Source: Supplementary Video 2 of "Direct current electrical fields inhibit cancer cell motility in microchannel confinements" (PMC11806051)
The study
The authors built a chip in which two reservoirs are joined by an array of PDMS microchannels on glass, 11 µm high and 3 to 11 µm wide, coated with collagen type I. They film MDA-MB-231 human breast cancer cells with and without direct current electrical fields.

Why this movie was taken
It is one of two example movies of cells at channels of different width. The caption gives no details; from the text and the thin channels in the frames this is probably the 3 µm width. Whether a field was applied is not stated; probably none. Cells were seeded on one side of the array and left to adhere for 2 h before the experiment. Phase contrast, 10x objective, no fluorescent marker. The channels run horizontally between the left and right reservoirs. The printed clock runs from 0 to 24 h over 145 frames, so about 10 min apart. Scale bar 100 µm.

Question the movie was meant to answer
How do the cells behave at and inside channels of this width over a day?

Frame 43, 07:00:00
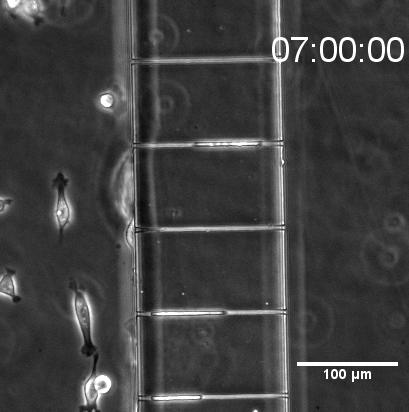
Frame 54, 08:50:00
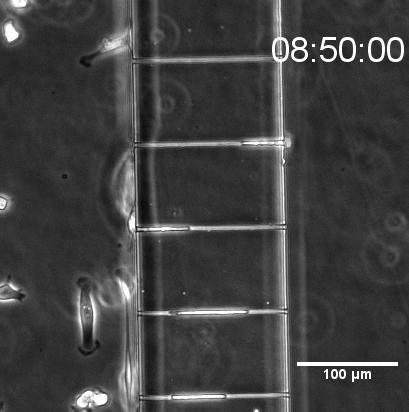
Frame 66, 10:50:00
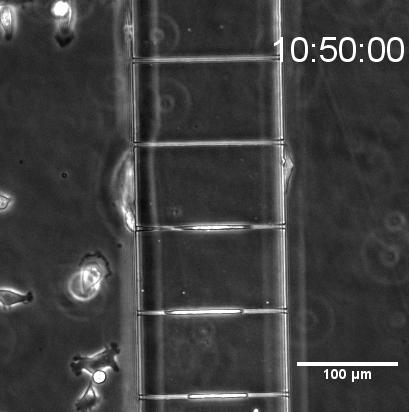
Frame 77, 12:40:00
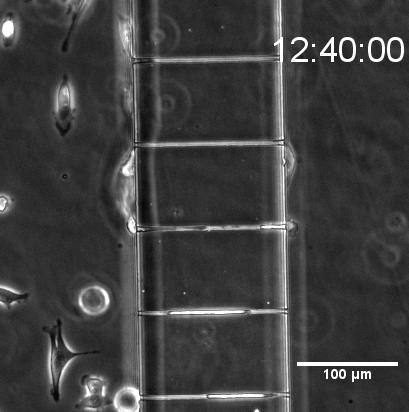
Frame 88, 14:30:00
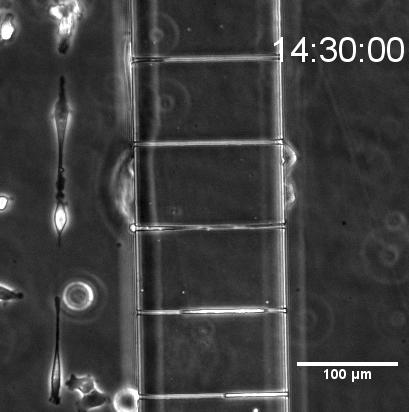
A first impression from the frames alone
A confined cell lengthens over many hours while its front stalls, then breaks into bright segments. Frames: the body is roughly 60 to 65 µm long near 07:00, about 80 µm by 12:40 to 14:30, and the whole segment including its thin rear end is around 95 to 100 µm by 20:30. The front stays about 15 µm short of the exit, and from 23:10 the continuous bright body becomes several bright segments. Known: dividing cells normally round up, which a channel of about 3 µm would prevent. Inference: the lengthening could be growth through the cell cycle with nowhere to round, stretching between two competing ends, or swelling. The segmentation could then be confined or failed mitosis, blebbing, nuclear rupture or apoptosis. Lengthening in a cell that has stopped travelling is not explained by ordinary crawling.

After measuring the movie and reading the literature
Trapped cell turns repeatedly, then stretches both ways
In a very narrow channel one breast cancer cell changes direction several times, stops just short of the exit, and then sends a thin arm back toward the entrance until it spans almost the whole channel, and in the last hour its bright body looks broken into pieces.

The question was whether a cell stuck in a channel about 3 µm wide grows longer for many hours and then breaks up. In one cell of the five that fully entered channels here, the lengthening is real. With both thin ends counted, it goes from 80 µm at 7-8 h to 93 µm at 14 h and about 128 µm at the end, 1.6-fold. No marker for force, volume, nucleus or viability exists, so the cause is inferred.

A front that simply stalls is too simple a description. The cell turns at about 8.2, 10.2, 11.7 and 12.7 h, both ends moving together, then runs to about 10 µm from the exit by 15-16 h. It does not leave. Its old rear becomes a new front: a thin arm grows toward the entrance at 5.2 µm/h while the exit-side end slips back at 1.1 µm/h. I read this as a cell pulled out between two ends, at about 60 %.

The evidence is mixed. Internal texture moves with a clean gradient at 16-18 h, but in only one of four late windows, with a rough one later and none in the other two. About 13 of the 48 µm were gained before the two-way phase, and a cell in another channel gained about 12 µm while migrating steadily, so slow growth may contribute. The other cell that failed to exit has thin arms on both sides but barely lengthened, 104 to 111 µm, and did not segment.

The bright pieces in the last hour are real and not a focus change, since the neighbour keeps its brightness and smooth core. Their meaning is open. One of three comparison cells is beaded by eye and then leaves its channel normally; two are not beaded. Falling brightness fits the start of death; ends still moving outward at the last frames argue against finished death. One gap looks like a pinch or a division, yet the division-like event examined in the wider channels of Video 1 shows a short swollen body becoming two, and this cell never shortens.

The source paper plots length for permeating cells and counts those that stay as 'invasive'. The parts I read do not describe this course; its supplementary kymographs could not be displayed and Figure 3 was not opened. Turning back, enlargement of confined non-dividing cells and elongated division are published. What remains is one example of known behaviours in an unusual sequence, with an unresolved ending. Nuclear and viability markers over a further 12 h would settle it.

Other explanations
1. Cell-cycle growth with no room to round, about 25 % as main cause, about 50 % as a contributor. For: 80 to 93 µm before two-way stretching, and a similar slow gain in the moving row-396 cell (64 to 76 µm). Against: growth alone does not predict one end advancing with the other nearly still. Volume not measured.
2. Confined mitosis or cytokinesis at 23 h, about 15 %. For: a clean gap near x=240 with texture diverging around x=230 (+2 to +3.5 right, -2 to -6 µm per h left). Against: the one division-like event examined in Video 1 shows a short, channel-filling body, then two (frames 97-106); this cell never shortens and ends in several unequal pieces. That comparison is from a wider channel, n = 1; published elongated division was in 12 µm channels, so a 3 µm division could look different.
3. Death (apoptosis, blebbing) beginning at 23 h, about 25 %. For: core brightness 251 to 211, summed core signal 4883 to 2992, and beading within about an hour. Against: left arm and right tip are still moving outward at the end; MDA-MB-231 viability at least about 90 % after 3 days in another study. No viability marker, so not excluded.
4. Nuclear rupture: not testable, no nucleus resolved.
5. Torn apart by its two ends, about 10 %: fits gap and divergence, cannot be told from 2.
6. Focus, lamp or drift artefact, under 5 %: neighbour and empty-channel controls.
Percentages for 2-6 concern the segmentation, for 1 the lengthening.

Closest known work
Nearest: PMC10427377 (passages opened): more than half of non-dividing confined cells increase their longitudinal area after 60 h (plotted for dermal fibroblasts); fewer divisions in confinement; high MDA-MB-231 viability. Differs: cell type in the plot, time scale, no end tracking. 
PMC2806915 (Rolli 2010, passages opened): Panc-1; cells that stop or turn around, sliding versus push-and-pull. Differs: near-constant length in channels.
PMC3112217 (passages opened): cells including MDA-MB-231 permeate or repolarise at tapered channels. Differs: tapers, no stretch to fill a channel.
PMC4872764 (passages opened): elongated division, HT1080 in 12 µm channels.
PMC12675006 (passages opened): MDA-MB-231 more elongated in about 3.5 µm channels.
PMC10150694 (not opened): competing leading edges in neutrophils.
Left as new: only the sequence in one cell, turning back, then 1.6-fold two-ended lengthening, then an unexplained segmented look.

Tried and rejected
Full-length detection in a check pinned the right end at 282 on the exit wall; replaced by dark-tip tracking. Ridge tracking of texture jumped between features (correlation 0.43); local correlation was clean in 1 of 4 late windows. A first Video 1 kymograph used rows between channels and was redone. Bright-core length was dropped as evidence for volume redistribution because it depends on threshold and saturation. The notch count for row 143 was downgraded because its window was not confined to the body. Row-228 lengths before about 18 h are unreliable because of a thin remnant in that channel. Focus or lamp change was tested and rejected. Volume and viability could not be measured.

